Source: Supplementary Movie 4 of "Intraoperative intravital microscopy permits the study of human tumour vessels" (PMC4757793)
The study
The authors built a mobile epifluorescence microscope for the operating room and filmed blood vessels in melanomas of anaesthetised patients just before the tumours were removed, aiming to measure vessel diameter, density and blood flow.

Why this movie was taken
It illustrates how recordings were analysed, using the tumour of Patient #3. The view is a single greyscale panel labelled "Tumor Microenvironment". The dye is fluorescein, injected into a peripheral vein (0.5 ml of 25% per observation); brighter means more fluorescein. Haemoglobin in red blood cells absorbs light, so vessels can look dark without dye; the tumour may also contain dark melanin. Total magnification was ×100 (×10 objective), recorded at about 20 frames per second; the playback speed is not stated. The first and last frames show no clock or scale bar. Breathing was paused for up to 30 s to limit motion, but the field can still shift. Analysis text or marks may be overlaid; such overlays and repeated frames are not biology.

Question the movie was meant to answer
What can be measured about the shape, width and blood flow of vessels in a living human tumour?

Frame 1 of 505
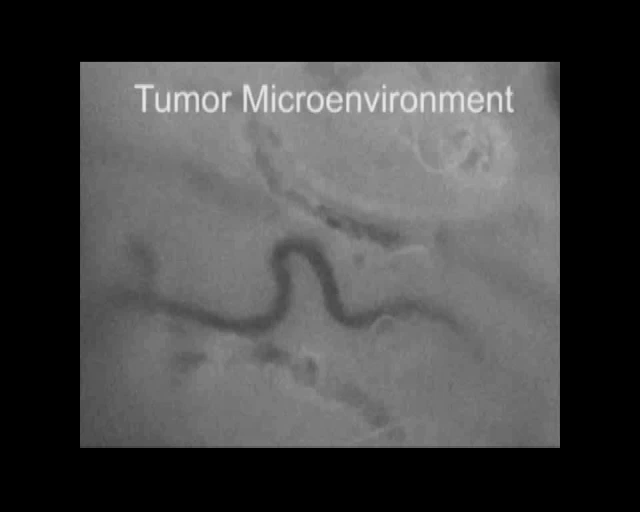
The tumour is being supplied here by its own microvessels: endothelial tubes that carry plasma and red cells through melanoma and stromal tissue. Oxygen, nutrients and any intravenous drug arrive this way, and delivery depends on vessel width, path length, wall leakiness and whether blood moves at all. In many tumours, sustained angiogenic signalling such as VEGF leaves vessels winding, uneven and sluggish. Injected fluorescein should mark the plasma of any vessel connected to the circulation, while red cells absorb light and can make flow traceable.

The central vessel makes a sharp hairpin bend yet keeps a fairly even calibre around it, so it is tortuous without obvious bulging or narrowing. It stands out dark against brighter tissue, which fits a lumen packed with haemoglobin and carrying little bright dye at this moment. The brighter surroundings could be autofluorescence, scattered light or fluorescein already leaked from vessels; one frame cannot separate these. The vessel probably leaves the focal plane where its ends blur, and it seems to meet a side branch at one end. The patchy dark tracks on either side may be vessels with broken red-cell columns, or melanin deposits. Flow cannot yet be judged, since a filled lumen could be perfused or stagnant.

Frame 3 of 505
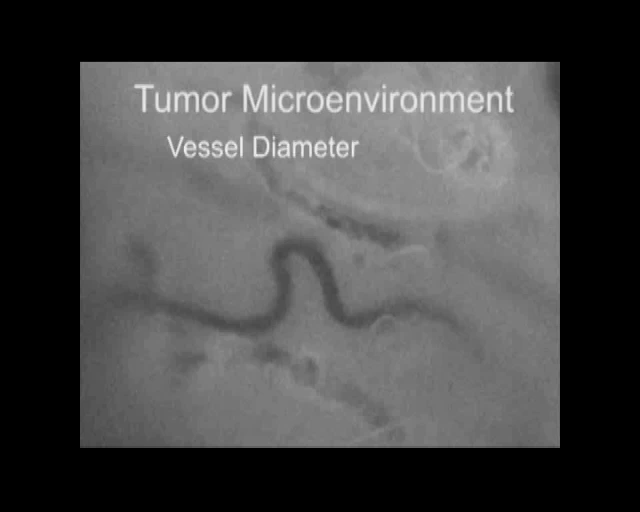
The tumour vessel holds its shape and calibre over this short interval: the hairpin, its side branch and the neighbouring patchy tracks all stay in place, and the lumen remains dark, with no sign of bright plasma entering. That gives no evidence of constriction, dilation or dye arrival, and it cannot show that blood is still, because the frames may be repeated and a densely packed red-cell column can move without looking different.

The recording now turns to vessel diameter, which matters because, for smooth flow through a simple tube, resistance rises with roughly the inverse fourth power of lumen radius, so small differences in width strongly affect supply. Here the dark band probably reports the haemoglobin-filled column rather than the full vessel. A thin plasma layer at the endothelium and the wall itself would lie outside it, and blur softens its edges.

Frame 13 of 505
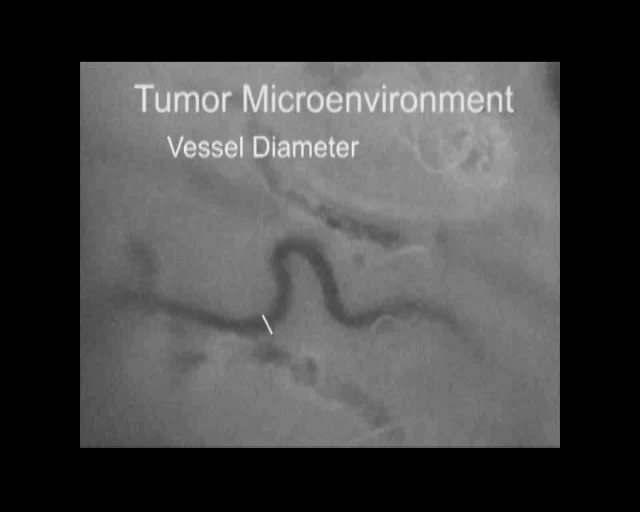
The tumour vessel again shows no visible change: the hairpin, its side branch and the neighbouring tracks keep their form, and no bright plasma enters the lumen. The authors have drawn a line across the vessel where it turns into the hairpin, roughly perpendicular to its course, to sample the width of its blood column.

One crossing gives the width only at that site and moment. Placement on a bend matters, because an oblique cut through a curved tube would overstate its width. The steady calibre gives no sign of vasomotion, the rhythmic narrowing that contractile mural cells produce in other microvessels, but that usually takes seconds, so this short and possibly repeated stretch cannot exclude it. Width also says nothing about whether red cells are moving, so supply remains unknown.

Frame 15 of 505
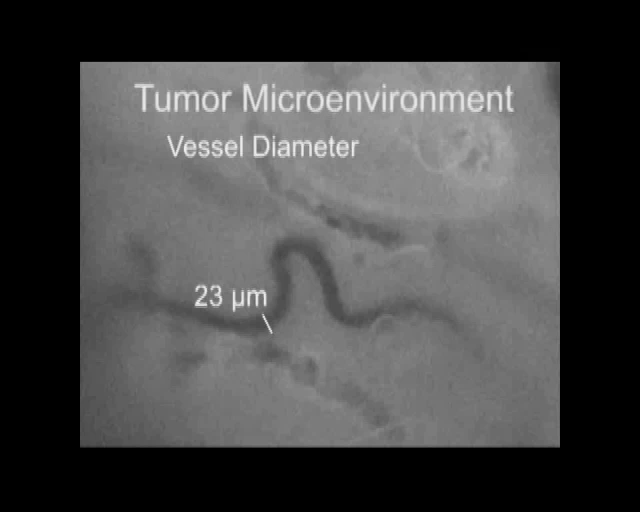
The tumour vessel's blood column measures 23 µm at the entry to the hairpin, the first figure the authors give for this tumour. A human red cell is about 7 to 8 µm across, so roughly three could sit side by side, whereas typical capillaries of 5 to 10 µm pass them nearly in single file. A multi-file stream would explain why the lumen looks continuously dark, without plasma gaps between cells.

That width fits a small venule, an arteriole or an enlarged tumour capillary. Wall structure and flow direction would help tell these apart, and neither is visible. If the drawn line spans the stated width, the two hairpin limbs lie only about 50 µm apart, so they probably supply overlapping tissue while the detour adds length and resistance.

The vessel itself does not visibly change, and the lumen stays dark, so flow remains unresolved.

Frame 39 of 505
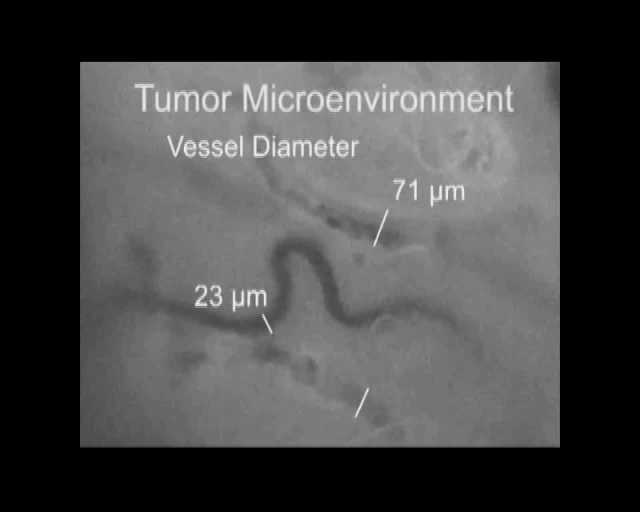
The tumour's vessels differ widely in calibre within one small field: the authors assign 71 µm to the patchy track beside the hairpin, about three times the hairpin's 23 µm, and have marked a third vessel on the other side, not yet given a value. They evidently read both tracks as vessels, which weakens my melanin alternative without excluding pigment along them. If both lumens were round, the wider one would have roughly 90-fold lower resistance per unit length, so under a similar pressure gradient it could draw blood away from narrow neighbours.

The 71 µm line extends well beyond the track's dark core, so the wide lumen may hold clumped red cells within paler plasma, or its margins may lie out of focus. The clumps stay put, but the image may be frozen, so stasis is unproven. The two lines do not share one scale, so my 50 µm limb spacing was unreliable; it may be nearer 80 µm.

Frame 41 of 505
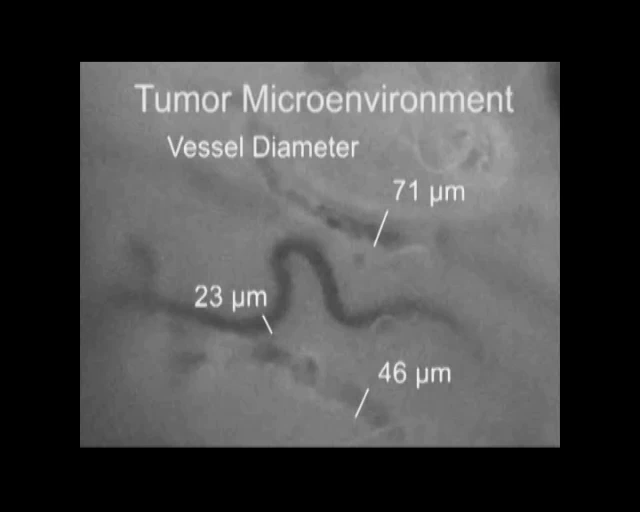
The tumour's third vessel now has a width, 46 µm, so three neighbouring vessels span 23 to 71 µm with no visible change in any of them. If packed equally with red cells, the wider lumens should absorb more light, yet this vessel is paler and patchier than the 23 µm hairpin. It probably carries fewer or clumped red cells or lies deeper, where overlying tissue blurs it; pigment along its course is still possible.

For a round lumen, the 46 µm vessel would have about one-sixteenth the hairpin's resistance per unit length, but only half its wall area per volume of blood. Wide channels can therefore carry much blood while exchanging less of it with tissue. Uneven calibre is common in tumour vessels, but a normal arteriole–venule network also varies, so three widths do not establish abnormality.

The three lines imply three different scales, so they probably mark sites rather than exact lumen edges, and my limb-spacing estimates should be dropped. Flow remains untested.

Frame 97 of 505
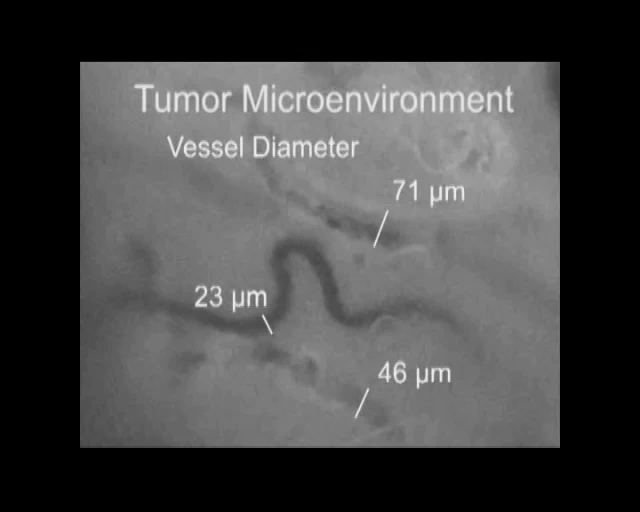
The tumour's three measured vessels show no visible change: each keeps its width and course, the clumps in the wider two stay put, and no bright plasma enters the hairpin's dark blood column. If the movie plays at the recorded rate of about 20 frames per second, this stretch lasts nearly three seconds and should span a few heartbeats. Living tissue usually shifts slightly with each pulse even when breathing is paused, and red cells in a perfused vessel of this size would normally travel many cell lengths in that time. Such complete stillness, in tissue as well as blood, therefore probably means a single image is being held while the diameters are shown.

That weakens my earlier use of steady calibre and fixed clumps as even slight evidence about vasomotion or stasis. The widths describe the vessels at one instant, and whether blood moves through them remains untested.

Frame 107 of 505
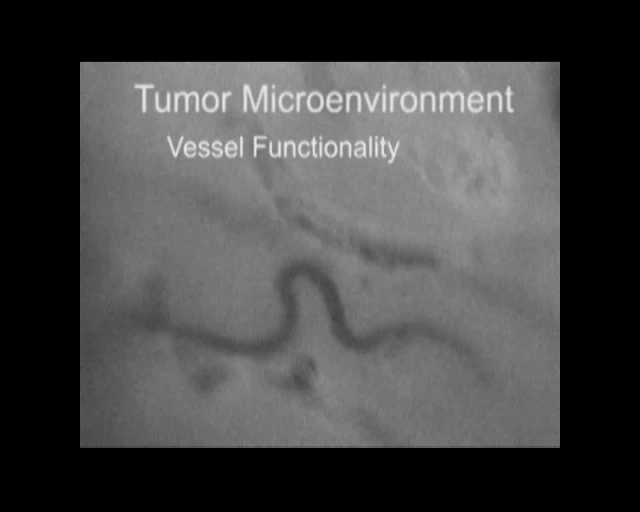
Blood is moving through both wider vessels as live recording resumes. In the widest vessel, the dark column of packed red cells slides along the vessel, away from the hairpin's apex and out beyond its far limb, while paler contents replace it behind. In the 46 µm vessel, a dark clump leaves the hairpin's near lower bend and moves the same general way, passing beneath the loop. Fixed melanin would not travel along a vessel, so pigment is now an unlikely explanation for these patterns.

The tissue also shifts as a whole, probably from pulse, residual breathing or handling. Both columns advance relative to the hairpin, however, so tissue displacement alone cannot explain their motion. No common scale or time base is yet shown, so I give a direction but no speed. The renewed motion supports my view that a still image was held earlier.

The hairpin keeps its shape and stays uniformly dark. No boundary or texture travels along its dense red-cell column, so its flow is unresolved even as the authors turn to vessel function.

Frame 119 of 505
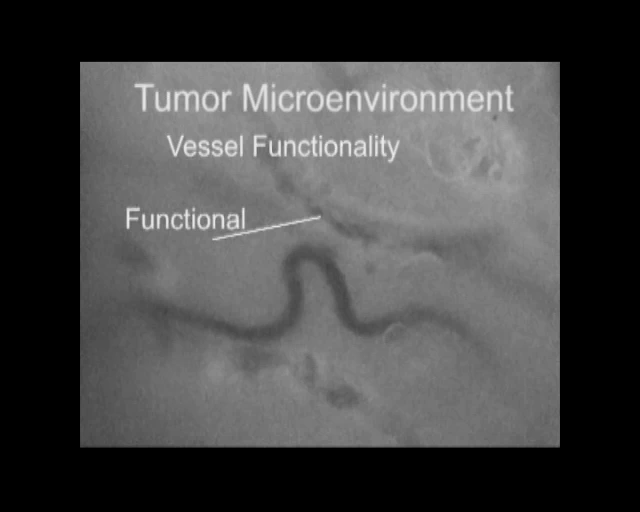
Red cells travel in trains through the tumour's widest measured vessel, which the authors now mark "Functional", presumably meaning that it carries flow. Its long dark column keeps moving away from the hairpin's apex and fades beyond the far limb, a pale gap follows, and a shorter dark stretch enters behind it near the apex. Such trains probably form when red cells aggregate in slow flow, or when branches feed in blood with uneven cell content. The 46 µm vessel does the same: its dark clump draws steadily away from the hairpin's near lower bend, and a second clump enters upstream, so it is perfused too.

The tissue jolts back and forth and its focus shifts, but the clumps advance in one direction relative to the hairpin through these jolts. That rules out tissue motion or refocusing as the main cause. Speed waits on a scale and a time base.

The hairpin stays evenly dark, with no movement along it. No lumen fills evenly with bright plasma, so the case for flow rests on red-cell contrast, not fluorescein filling.

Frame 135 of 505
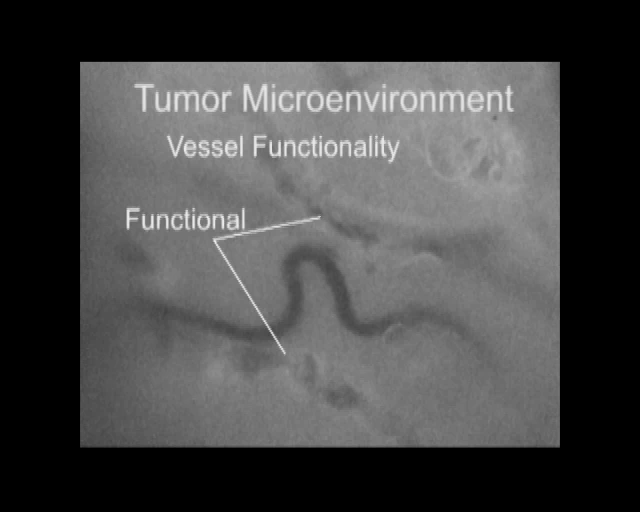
The tumour's 46 µm vessel is now also marked "Functional", so the authors evidently judge that both wider, patchy vessels carry blood. That fits the regrouping of its dark clumps seen earlier, but this stretch adds no new evidence of flow. The clumps in both vessels keep their arrangement and the tissue stops jolting, so an image is probably being held again rather than blood having stopped everywhere at once.

The hairpin has no label of its own so far; the new pointer only crosses it. Its even, dark column allows two opposite readings: dense red cells streaming without visible gaps, or red cells packed in stagnant blood. In leaky tumour vessels, plasma loss can concentrate red cells and raise viscosity, which favours stasis, but no leak is shown here. Its sharp outline therefore does not establish that it delivers oxygen or drug.

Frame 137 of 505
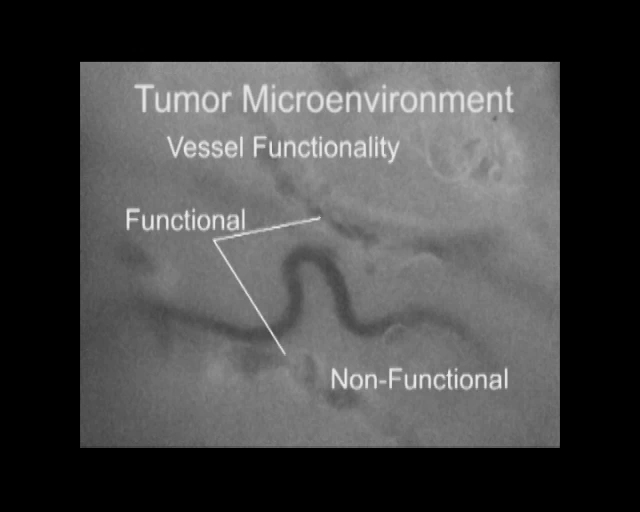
The authors now judge that at least one vessel in this tumour field carries no effective flow: "Non-Functional" appears below the hairpin's far limb. It has no pointer yet, but the hairpin is the likeliest target because both wider vessels are already called functional. That would favour the stagnant reading of its dark column, with red cells trapped and no dye-bearing plasma replacing them. The vessels themselves do not change, so this is the authors' verdict rather than new evidence of stasis.

If the hairpin is stagnant, its open, even lumen argues against collapse along the visible stretch. A clot or compression out of view, or too little pressure difference between its ends as wider neighbours take the flow, could stop it; none of these is shown. Trapped red cells would soon give up their oxygen, leaving nearby tumour cells dependent on diffusion from perfused neighbours. In other tumours such stoppages can be temporary, so one short recording cannot show permanent failure.

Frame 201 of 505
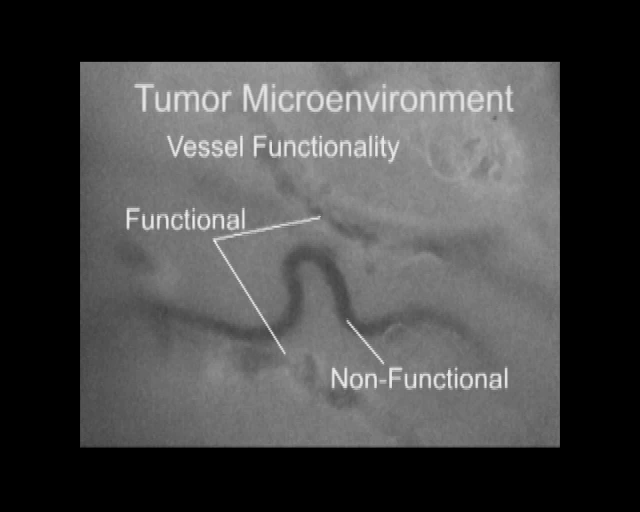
The authors now identify the hairpin itself as non-functional, with the new pointer ending on its far limb, so in their reading a tumour vessel can be open, evenly wide and full of red cells yet deliver little or nothing. None of the three vessels visibly changes, and the clumps in the wider two stay fixed, so an image is probably still being held and this adds no new test of stasis.

I earlier linked the hairpin's lack of bright plasma to stagnation, but that is weak evidence, because the two "functional" vessels show no clearly bright plasma either. The useful contrast is that their clumps rearranged while the hairpin's column showed no traceable movement, which dense, gap-free flow could also produce.

If flow has truly stopped, the endothelium has lost its shear stress. In other vascular beds, sustained loss favours regression over days, so an intact tube could mean a recent or intermittent stoppage.

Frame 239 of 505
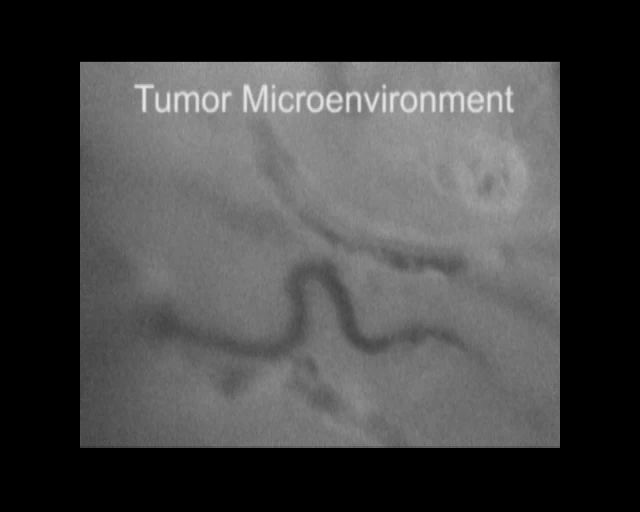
The tumour's two functional vessels appear to flow again as the held image ends, but this is a replay rather than a new observation: the tissue displacements and the positions of the red-cell clumps repeat the sequence shown before the functional labels, image for image. In the widest vessel, the same dark column slides away from the apex and beyond the far limb, and in the 46 µm vessel the same clump moves away from the hairpin's lower bend. The repeat gives a second look at the direction of flow, but no independent evidence that it persists.

A faint second track seems to meet the widest vessel near the apex. Blood moves away from that point, so a connected track would be a tributary. A thin dark streak within the vessel could then be red-cell-rich blood running beside paler blood with little mixing, as happens where venules join.

The hairpin's loop remains evenly dark, with no traceable movement, which is compatible with the non-functional label. Its outer end looks slightly uneven and tapered, so my even-calibre description holds best for the loop; defocus may explain the taper.

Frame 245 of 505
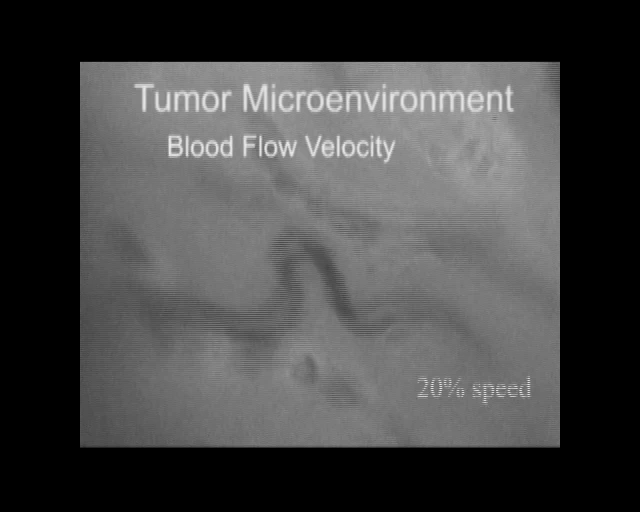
Red cells keep moving through both functional vessels, and the authors now turn to how fast they travel. Most of this stretch still repeats the earlier recording; only its final image goes beyond it. In the widest vessel, the dark column passes beyond the hairpin's far limb and a short dark segment follows from near the apex. In the 46 µm vessel, one clump has moved well past the lower bend and a second is arriving behind it. The hairpin's column stays evenly dark; its brief doubling comes from two moments interlaced in one frame as the tissue moves, not from dilation or a new branch.

Velocity matters because, with lumen area, it sets how much blood a vessel delivers. It must be measured against the moving tissue, and the hairpin offers a steady landmark. At about 20 frames per second, blood moving at 1 mm/s would travel 50 µm between frames, so fast clumps could be confused with their neighbours. Here each clump advances by less than its own length between images, which makes the direction clear. A "20% speed" label is appearing, but the images still change at the earlier pace. Speed remains unread without a common scale.

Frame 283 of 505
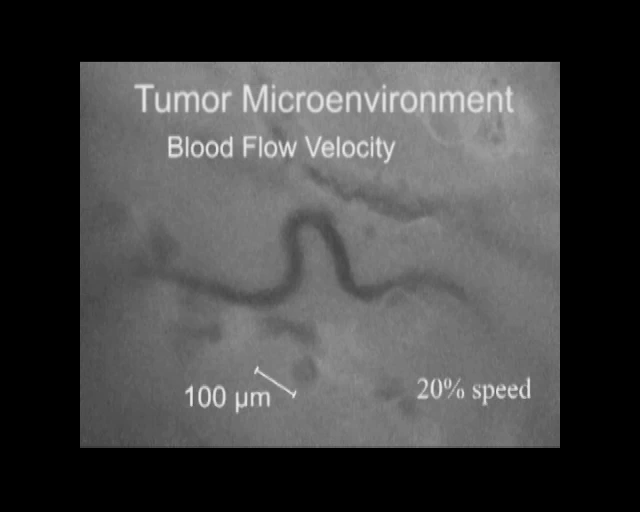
Red cells stream through both wider vessels, and the authors now mark a 100 µm distance roughly parallel to the 46 µm vessel, presumably a path over which to time them. Measured against the hairpin, clumps in the 46 µm vessel move on from image to image, always away from the lower bend. By the bar, and if this stretch plays in real time, they travel at about 0.2 mm/s, and the beaded columns of the widest vessel at about 0.3 mm/s. Playback slows only near the end, although the "20% speed" label is already shown.

The apparent side branch at the hairpin's outer end also carries this blood. A clump comes down it, meets the hairpin's end, reappears below and joins the train in the 46 µm vessel. It is therefore probably the upstream part of that vessel, crossing the hairpin or joined to it. The hairpin's column shows no matching movement, which would fit a stagnant side loop.

A dark spot below the hairpin stays put in the image while the tissue slides beneath it, so it is probably a speck in the optics. It briefly darkens the lower bend too, which is not a passing clump.

If the bar is to scale, the hairpin's limbs lie about 100 µm apart, within the usual reach of oxygen diffusion.

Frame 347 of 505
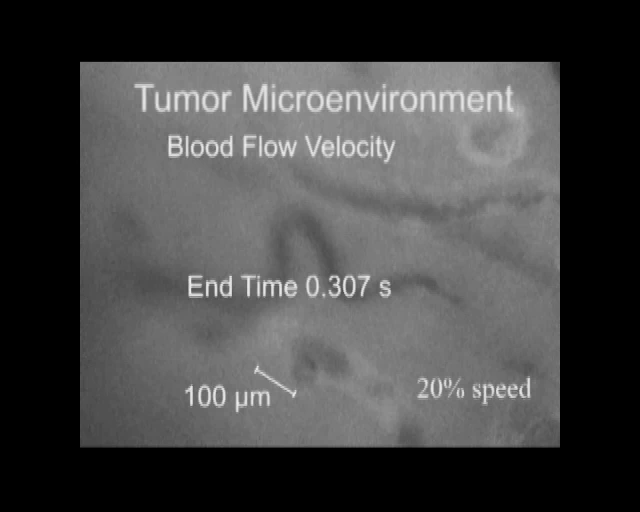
A clump of red cells moves down the 46 µm vessel as the authors time it. It slides away from the hairpin's lower bend, roughly parallel to the 100 µm bar, while the loop shifts much less. Their clock runs from 0.000 to 0.307 s, which gives about 0.33 mm/s if the marked path is 100 µm. Measured against the hairpin, the clump's edges have moved only about half that distance by the end mark, then advance faster. Over the whole passage they average about 0.2 mm/s by the same bar and clock. The end mark lies beside the stationary speck, ahead of the pale trailing edge, which could explain the difference.

This is slow for a vessel this wide: conjunctival vessels averaging 21 µm in healthy people carry blood at about 0.5 mm/s [PMC8027463], though functional vessels in human peritoneal tumours averaged 0.12 mm/s [PMC7925603]. A mean speed of 0.2 to 0.33 mm/s gives a wall shear rate of about 35 to 60 per second, low enough for red-cell aggregation to be plausible, and a flow of 0.3 to 0.6 nl/s.

The widest vessel now shows a clearer fork. Its blood moves toward the fork, so the vessel probably divides there, unless the lower arm is a separate vessel at another depth. The hairpin's column blurs with focus but stays dark and untraceable.

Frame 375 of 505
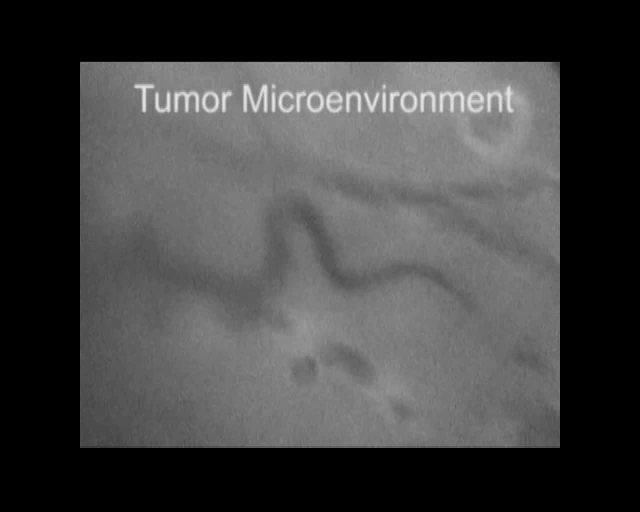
Red cells keep moving through the 46 µm vessel: the clump timed earlier draws away from the stationary speck, leaving a pale gap behind it, while another patch appears further along. The clump moves away from the hairpin as the tissue shifts slightly the other way, so tissue drift cannot explain the separation. Relative to the hairpin, both its edges advance by about 80 µm over this stretch. On the slowed time base that is close to 0.3 mm/s, faster than during the timed passage, so blood in this vessel probably moves unevenly. With few images and changing focus, I cannot tell whether the heartbeat sets that rhythm.

At the fork of the widest vessel, a dark stretch of the column passes into the upper arm, which darkens and then begins to pale, while the lower arm changes little. Red cells are therefore delivered to the upper arm in trains. The steady lower arm may be fed differently or lie at another depth.

The hairpin's dark column can be followed through both limbs with no gap or travelling boundary. That fits the authors' non-functional label, but densely packed flow is still not excluded. The broader, softer near limb is more likely defocus than dilation.

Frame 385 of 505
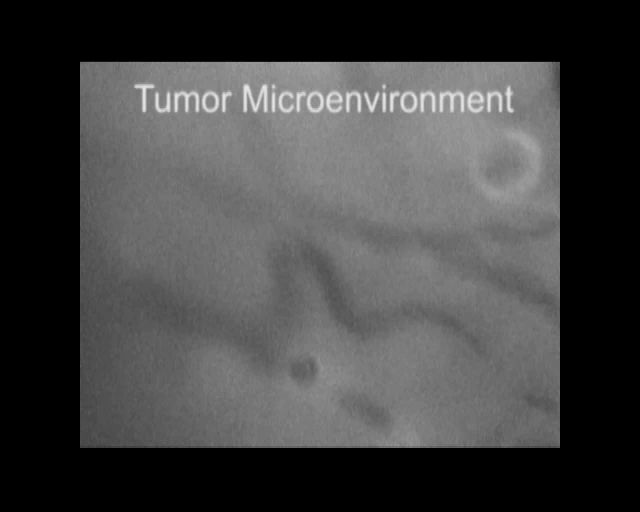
The tumour tissue lurches by about the spacing between the hairpin's limbs, roughly 100 µm by the authors' bar, probably from breathing, pulse or handling, and carries all three vessels with it. The hairpin, the fork of the widest vessel and the clump in the 46 µm vessel shift together by similar amounts. The clump's wider gap from the stationary speck is therefore mostly tissue displacement. Relative to the hairpin it moves only about 5 to 15 µm onward in the earlier direction. One image step cannot give a reliable speed, so this neither supports nor contradicts the authors' timing. That the clump travels with the tissue does confirm it lies in the tumour, unlike the speck.

The two arms of the fork stay visible. The lower arm stands out toward the edge of the field, but against its surroundings it is no darker than before, so more red cells need not have entered it. The hairpin's near limb and apex fade while its far limb stays dark, more likely tilt or defocus than emptying. Its flow remains unresolved.

